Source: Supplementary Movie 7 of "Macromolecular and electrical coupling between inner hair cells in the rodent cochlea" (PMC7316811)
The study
The authors ask whether inner hair cells, the sound receptor cells of the cochlea, work independently of their neighbours. They combine patch-clamp recording, dye loading, calcium imaging and electron microscopy, mostly in organs of Corti excised from mice.

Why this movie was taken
To image calcium while a patch-clamped inner hair cell is depolarised. According to the methods, the pipette solution holds the low-affinity calcium indicator Fluo-4FF (brighter when calcium rises; shown in grey), EGTA, and a red ribbon-binding peptide that is not evident in this grey view. In these experiments the voltage is ramped from -87 to +63 mV in 150 ms, with spinning-disk confocal imaging at 100 frames per second. The exact ramp onset in the movie and the age of the mouse are not stated. Three panels show bottom, middle and top sections of the cells, left to right. White arrows are the authors' markers. The printed clock runs from 10 to 350 ms. Scale bar 5 µm.

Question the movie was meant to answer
Does the calcium signal change when the patched cell is depolarised, and if so, where and when?

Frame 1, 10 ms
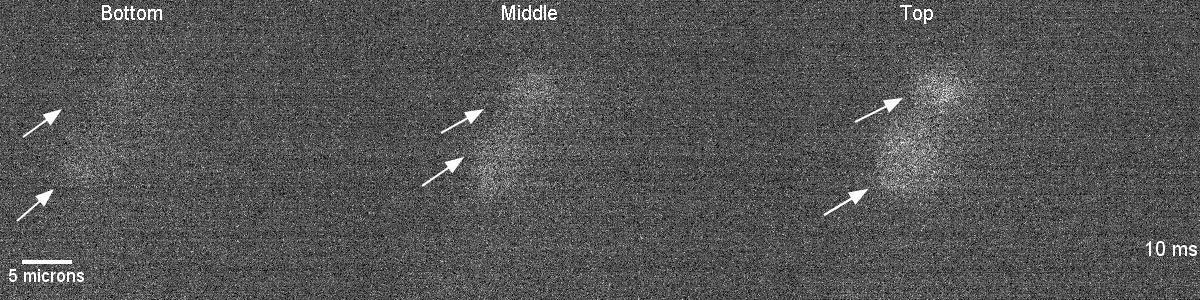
Inner hair cells turn sound into transmitter release. Deflection of the hair bundle depolarises the cell, CaV1.3 calcium channels clustered under the synaptic ribbons open, and the calcium that enters triggers release of glutamate vesicles onto auditory nerve fibres. This is known from other work, as is the view that each cell signals separately, shielded from its neighbours by supporting cells. Here the pipette replaces sound with a voltage ramp, and Fluo-4FF reports where calcium rises. Because the indicator binds calcium weakly and EGTA mops up calcium that spreads, strong signals should stay close to the channels. If a second cell responds along with the patched one, the two are probably coupled.

For now the cytoplasm looks near rest. Fluo-4FF gives only a faint, diffuse glow, with no bright spots at the membrane beside the arrows, so no calcium entry is detectable. The glow forms two bodies, clearest in the middle and top sections, with centres about 8 µm apart, which fits two adjacent inner hair cells; the authors describe them as two coupled cells. Indicator from one pipette has then probably reached both, although the frames alone do not show the boundary between them. The ramp's onset is unknown, but the channels are probably still mostly closed.

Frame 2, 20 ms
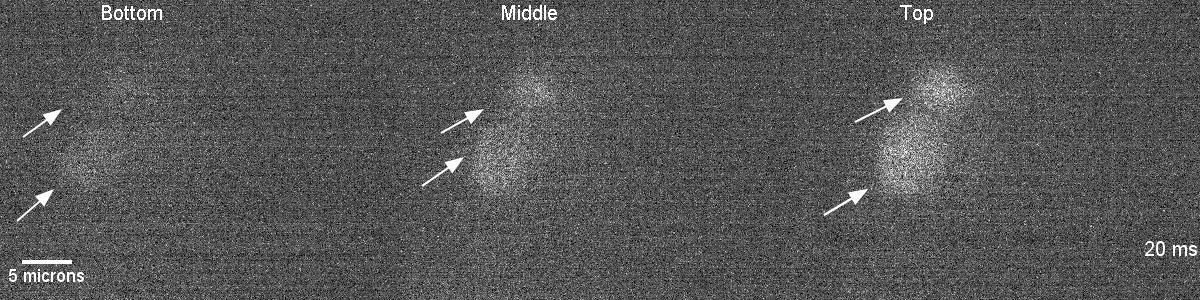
Both cell bodies still look close to rest, with no sign yet of calcium entering through the synaptic channels. Fluo-4FF is slightly brighter than 10 ms ago, but the rise is diffuse, fills both bodies and appears in all three sections, while the membrane beside the arrows shows no bright spot. Calcium coming through clustered CaV1.3 channels should instead appear first as small spots at the cell edge, especially with EGTA limiting its spread. The even rise is therefore more likely a dimmer first exposure than a calcium signal, though a small global rise cannot be excluded from two noisy frames.

The ramp climbs 1 mV per ms, so if it began at clock zero the patched cell would now be near -67 mV, just below where these channels are known to start opening appreciably. The clearer glow strengthens the outline of two bodies, but it does not yet show that they respond together.

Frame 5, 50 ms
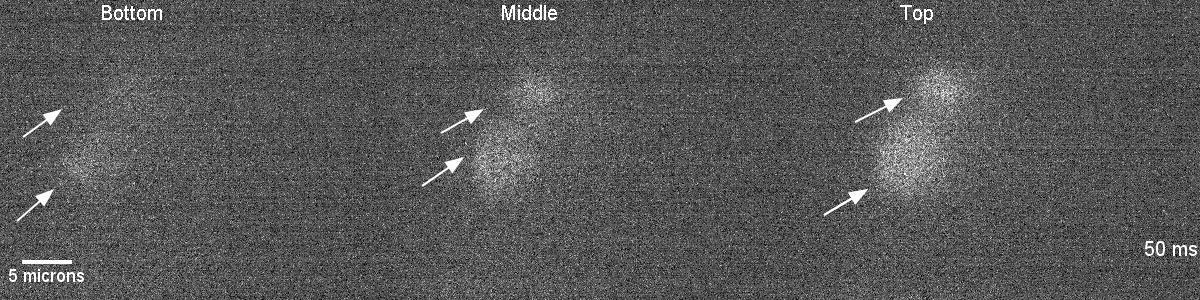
Neither cell body shows calcium entry yet. Fluo-4FF keeps the same diffuse glow in both bodies and all three sections from 20 to 50 ms, varying only within the noise, and no lasting bright spot forms at the membrane beside the arrows. The plateau supports reading the earlier rise as a dim first exposure, since progressive calcium entry during a ramp should have kept the signal climbing.

The silence also bears on timing. Had the ramp begun at clock zero, the patched cell would now be near -37 mV, where, from other work, a substantial fraction of CaV1.3 channels is open and the drive for calcium entry is still strong. So the ramp probably started later and the cell is still near its holding potential, although entry too small for this low-affinity indicator remains possible. These frames give a stable baseline for both bodies, but still no test of whether they are coupled.

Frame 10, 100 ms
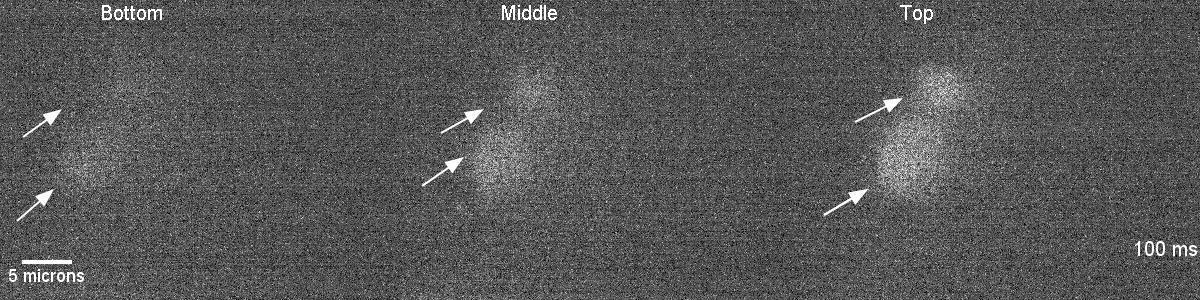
Both cell bodies remain at baseline, with no detectable calcium entry through the synaptic channels. From 50 to 100 ms, Fluo-4FF stays diffuse in all three sections, its small fluctuations do not build from frame to frame, and no spot persists at the membrane beside the arrows.

This makes a ramp start at clock zero unlikely. The patched cell would by now have reached about +13 mV, having passed the range around -20 to -10 mV where, from other work, inner hair cell calcium current peaks. Even with EGTA present, that current should have left a signal near the ribbons. More likely, the ramp has not begun or is still below the voltages that open many CaV1.3 channels, although weak or out-of-focus entry could be missed.

The steady glow also suggests that dye filling is not changing appreciably on this timescale, so a later rapid, local rise could be attributed to calcium. Whether the two bodies respond together remains untested.

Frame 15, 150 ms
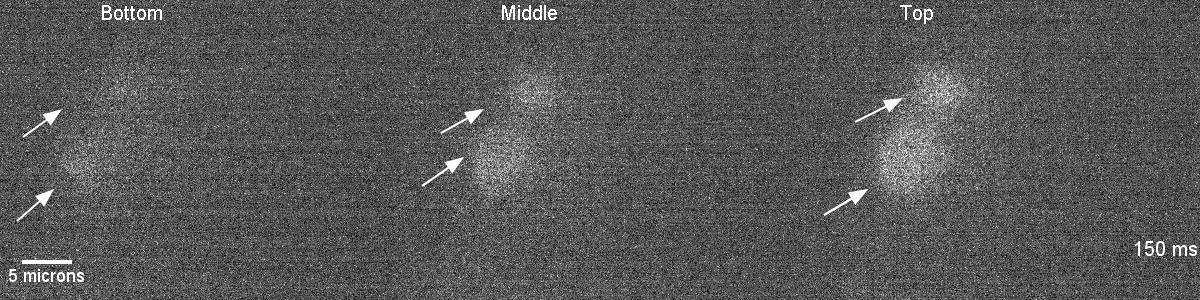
Neither cell body shows calcium entry yet. From 100 to 150 ms Fluo-4FF keeps its diffuse glow in all three sections. The lower body in the bottom section looks slightly more concentrated near its edge in some frames, including this one, but it fades in between and does not build, so it cannot be told from noise.

A full ramp started at clock zero would now be ending at +63 mV, having crossed the whole range in which CaV1.3 channels open and calcium is driven inward. The continuing silence therefore makes a later start more likely still, with the patched cell probably near its holding potential or only beginning to depolarise. The alternative is that the current was too small, or too far from these sections, for the indicator to report. If a full 150 ms ramp fits within the movie, it must begin by about 200 ms. Coupling between the two bodies remains untested.

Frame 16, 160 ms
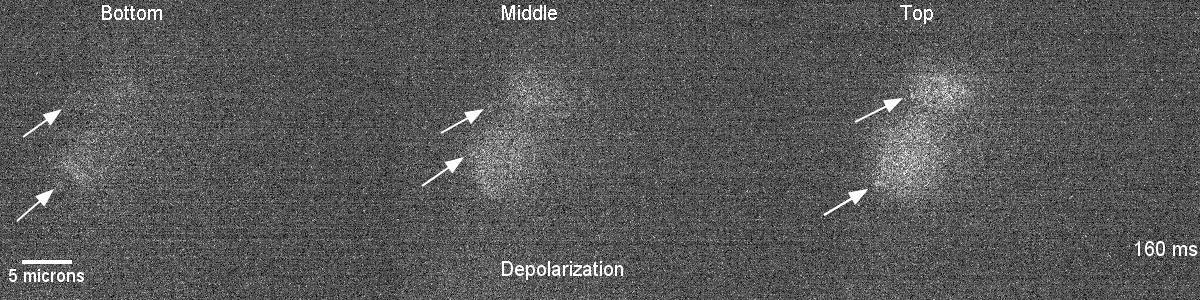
Calcium entry is just becoming detectable in both bodies as the patched cell is depolarised. The authors' "Depolarization" label first appears at 160 ms, and in the same frame Fluo-4FF brightens at the lower body's marked site in the top section, to roughly 40% of the glow step seen at no earlier time there. Weaker rises appear at the upper body's marked sites in the top and middle sections, while the sites in the bottom section are still marginal. Each is faint alone, but rises at several marked sites in one frame are more than the earlier flicker produced.

This also bears on what the label means. If it marked the start of a ramp from -87 mV, the membrane would have moved by 10 mV at most, and CaV1.3 channels would be almost all closed; in other work with the same ramp, active zones reach half activation near -27 mV on average (PMC10512025). So the ramp probably began some tens of milliseconds earlier, below the voltages that let calcium in, and the label was perhaps placed where the response becomes visible. A clock offset or a different stimulus cannot be excluded.

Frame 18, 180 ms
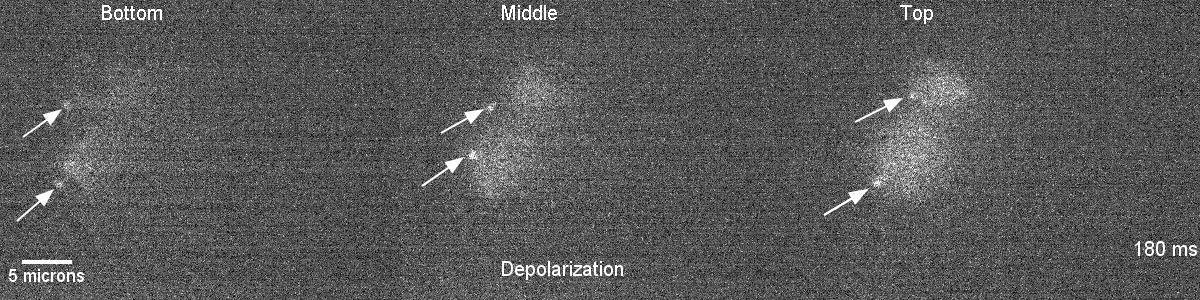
Calcium is now entering at discrete membrane sites on both bodies, probably through CaV1.3 channels clustered under synaptic ribbons. Fluo-4FF spots are present at all six arrows at 170 ms and strengthen by 180 ms, most on the lower body's middle and top sites. The brightening is not confined to them: in the bottom section the rest of the lower body rises by about 20%, partly as blurred foci within a few micrometres of the marked spot, which are probably active zones just out of focus or calcium near the basal membrane. The glow in the top section hardly changes, as expected if EGTA captures calcium before it spreads through the cell.

Both bodies respond within about one 10 ms frame of each other. Calcium diffusing from one to the other would be slower and would not produce separate membrane spots, so depolarisation has probably spread electrically from the patched cell into a coupled neighbour.

A ramp starting at 160 ms would have reached only about -67 mV, where few CaV1.3 channels are open. Strong entry at every marked site by then supports a ramp that began earlier than the label.

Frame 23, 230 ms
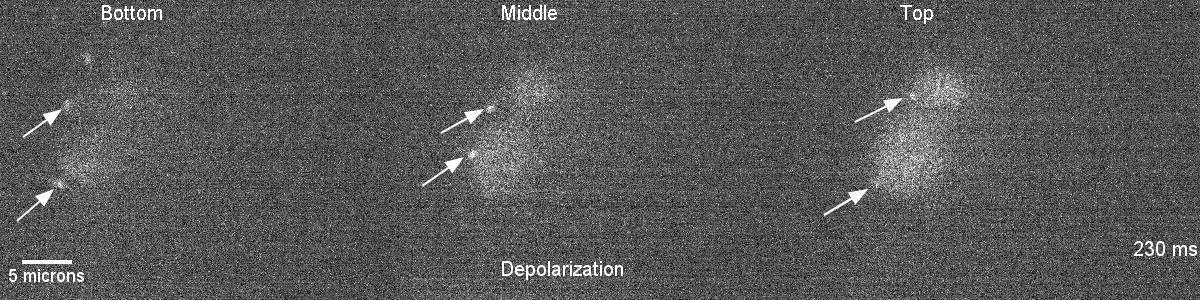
Calcium keeps entering at separate synaptic sites on both bodies, and the sites are not equally strong or in step. The lower body's site in the bottom section peaks near 200 ms, then weakens; its top-section site falls to about 40% of its peak by 230 ms, while its middle-section site stays near maximum. The upper body's marked spots are dimmer but mostly hold. Unmarked sites join them: one on the upper body in the bottom section, about 5 µm from the arrowed spot, emerges at 180–190 ms and remains; another, in the top section on the side away from the arrow, is present until about 220 ms. These are probably further active zones. The diffuse rise in the lower body's bottom section reaches nearly 30% at 200 ms and halves by 230 ms, so part of the signal reaches beyond the marked spots, although the cell interiors in the top section change little.

A broad peak and then decline are expected as the ramp passes the calcium current maximum and the inward drive shrinks. A response strong by 170–180 ms with a maximum near 200 ms would put ramp onset at roughly 100–130 ms, supporting a "Depolarization" label that starts mid-ramp. The staggered timing could reflect active zones with different voltage sensitivity, known from other work (PMC7917556), or a coupled neighbour receiving weakened depolarisation; these frames cannot separate the two.

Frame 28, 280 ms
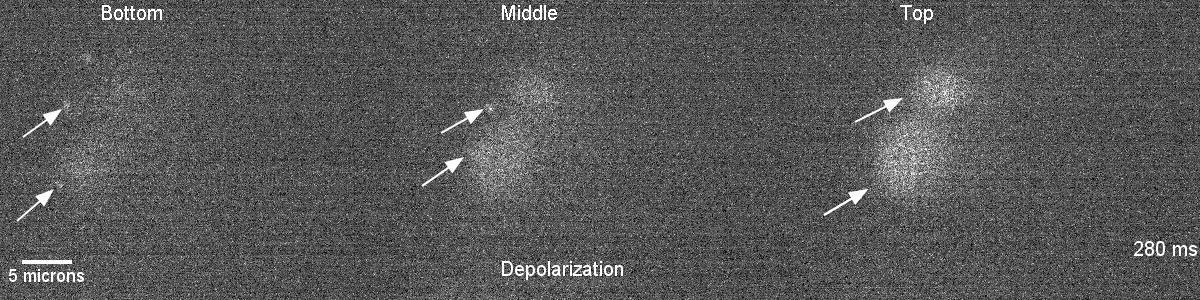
Calcium entry is declining at most marked sites while the label is still on, and in each section the lower body declines first. In the top section, the lower body's site is close to noise by about 250 ms and the upper body's by 260–270 ms. In the middle section, the lower body's site drops to about a quarter of its peak by 270 ms and is marginal at 280 ms, when the upper body's still holds well over half. In the bottom section, the lower body's site is still clearly detectable at 280 ms at about a quarter of its peak, while the upper body's marked site keeps most of its strength and the unmarked site has not dimmed. The diffuse rise near the lower body's base is gone by about 270 ms, so calcium is not accumulating there.

Fading is expected as the patched cell approaches the calcium reversal potential: CaV1.3 channels remain open, but little drives calcium inward. With the onset estimated earlier, the ramp would now be at or just past its end. The upper body's longer response fits a coupled neighbour receiving a smaller depolarisation, which would make the lower body probably the patched cell. Differences between active zones or slower local clearance could also explain it, and the spread between sections of the same body shows that site-to-site variation is at least as large. The nearly simultaneous onset does not itself show attenuation.

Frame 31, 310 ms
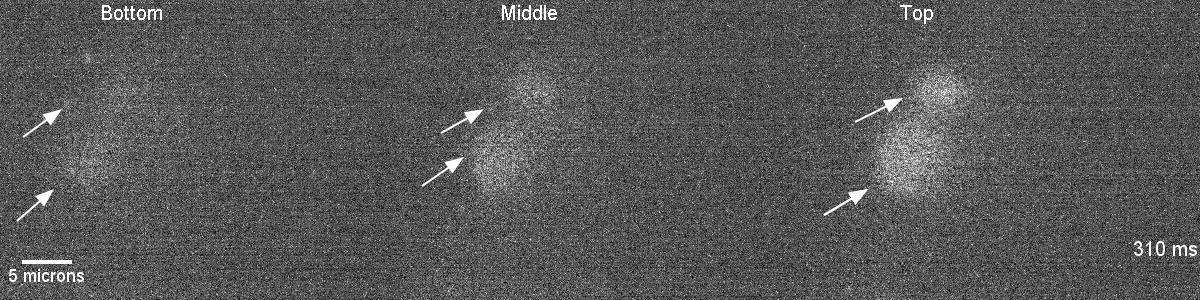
The calcium signal has ended on the lower body and is nearly gone from the upper body's marked sites. The lower body's bottom-section site is still faint at 290–300 ms and is lost at 310 ms. The upper body's marked sites in the bottom and middle sections fall to about a quarter to two fifths of their peaks but remain just detectable at 310 ms. The unmarked site near the upper body does not dim over this interval. Fluo-4FF inside both bodies is near its resting level, so the local calcium has probably been buffered or has diffused away without loading the cytoplasm.

The "Depolarization" label spans 160–300 ms, 15 frames or about 150 ms, which matches the length of the whole ramp. Its start does not fit the ramp's start: on that reading all six marked sites would have responded strongly below about -65 mV, far below the half-activation near -27 mV reported for these active zones (PMC10512025). The label therefore has the right length but probably lags the ramp by some tens of milliseconds, unless the clock is offset or another stimulus was used. If so, the ramp ended by about 250–280 ms, and the faint signals now left on the upper body outlast it, probably because calcium or the indicator's response clears slowly there.

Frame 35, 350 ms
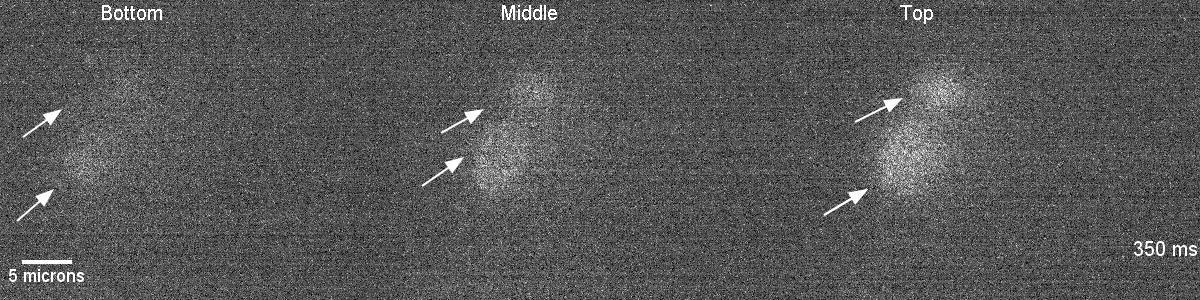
Both bodies have nearly returned to their pre-stimulus state, with one exception. The upper body's marked middle-section site is still faintly above rest at 320 ms and then lost, and its bottom-section site flickers at the edge of noise until 340 ms. The unmarked site beside the upper body declines slowly, but its Fluo-4FF spot is still there at 350 ms, at about half its peak, 50 ms after the "Depolarization" label ends. The movie stops before it clears.

Whichever way the label relates to the ramp, calcium at the unmarked site outlasted the stimulus. Slow local clearance is the likeliest reason; a brief influx as the membrane returned to rest before the channels closed should have added a late rise, which is not seen. This weakens the use of the upper body's late fade as a sign of smaller depolarisation.

Overall, depolarising one patched cell evoked brief calcium entry at membrane sites on both bodies, without a lasting rise inside either. Nearly simultaneous onset favours electrical coupling of the two inner hair cells.

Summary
Inner hair cells convert depolarisation into transmitter release. From other work, CaV1.3 channels clustered under synaptic ribbons open, and the local calcium triggers glutamate release. Here a voltage ramp replaced sound, and Fluo-4FF with EGTA favoured detection of calcium close to its entry sites.

From 20 to 150 ms two adjacent bodies, which the authors describe as two coupled inner hair cells, held a steady, diffuse glow. Faint spots appeared at some marked sites of both bodies at 160 ms, and all six marked sites were clear at 170 ms. The strongest sites peaked near 200 ms. Top-section sites had faded by about 270 ms, the lower body's last marked site by 310 ms and the upper body's by about 330–350 ms. An unmarked site was still at about half its peak at 350 ms.

The "Depolarization" label spans about 160–300 ms, the length of a 150 ms ramp, but entry at its very start implies that the ramp began earlier, probably near 100–130 ms. Fading then fits a shrinking inward drive for calcium, followed by clearance. Away from the spots, the lower body's base rose by up to about 30% near 200 ms and recovered by about 270 ms; the top-section interiors changed by only a few per cent, so most calcium was probably buffered near its entry sites.

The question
Yes. Calcium signals rose during depolarisation mainly as small spots at membrane sites of both bodies, with a weaker, transient spread near the base and no lasting rise inside. The 20–150 ms frames give the baseline, 160–170 ms the onset, about 200 ms the strongest signal, and 230–350 ms the decline.

The movie answers "where" and the clock timing clearly, but the mechanism only partly. The ramp onset is not shown, so voltages at each site are estimates. The ribbon peptide is not visible, so the spots cannot be confirmed as synapses here. The joint response favours electrical coupling, but the movie does not show how the cells connect.

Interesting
First, both bodies responded within about one frame, although one cell was patched. Dye and depolarisation probably pass between coupled inner hair cells; in the paper's first movie, dye from one patched cell fills its neighbour over about two minutes. Coupling would pool their signals and could blur frequency or intensity coding. I am moderately confident. Paired recordings, tracers of different sizes, gap junction blockers and electron microscopy of the contact would test this and its route.

Second, sites differed in strength and duration, and in each section the lower body's marked site faded before the upper body's. The neighbour may be depolarised less, or active zones may differ in channel number or voltage sensitivity, as reported elsewhere (PMC7917556). The difference is visible, but I have low confidence in its cause, partly because in similar work the planes are imaged with separate ramps (PMC10512025). Repeated ramps, patching each cell in turn, would separate these.

Third, the unmarked site outlasted the label by at least 50 ms, to the end of the movie. Slow clearance is likely, since no late rise suggested a tail current. My confidence is low, since it is one dim spot. Faster imaging, voltage steps, stronger buffering with BAPTA and a longer recording would test it.

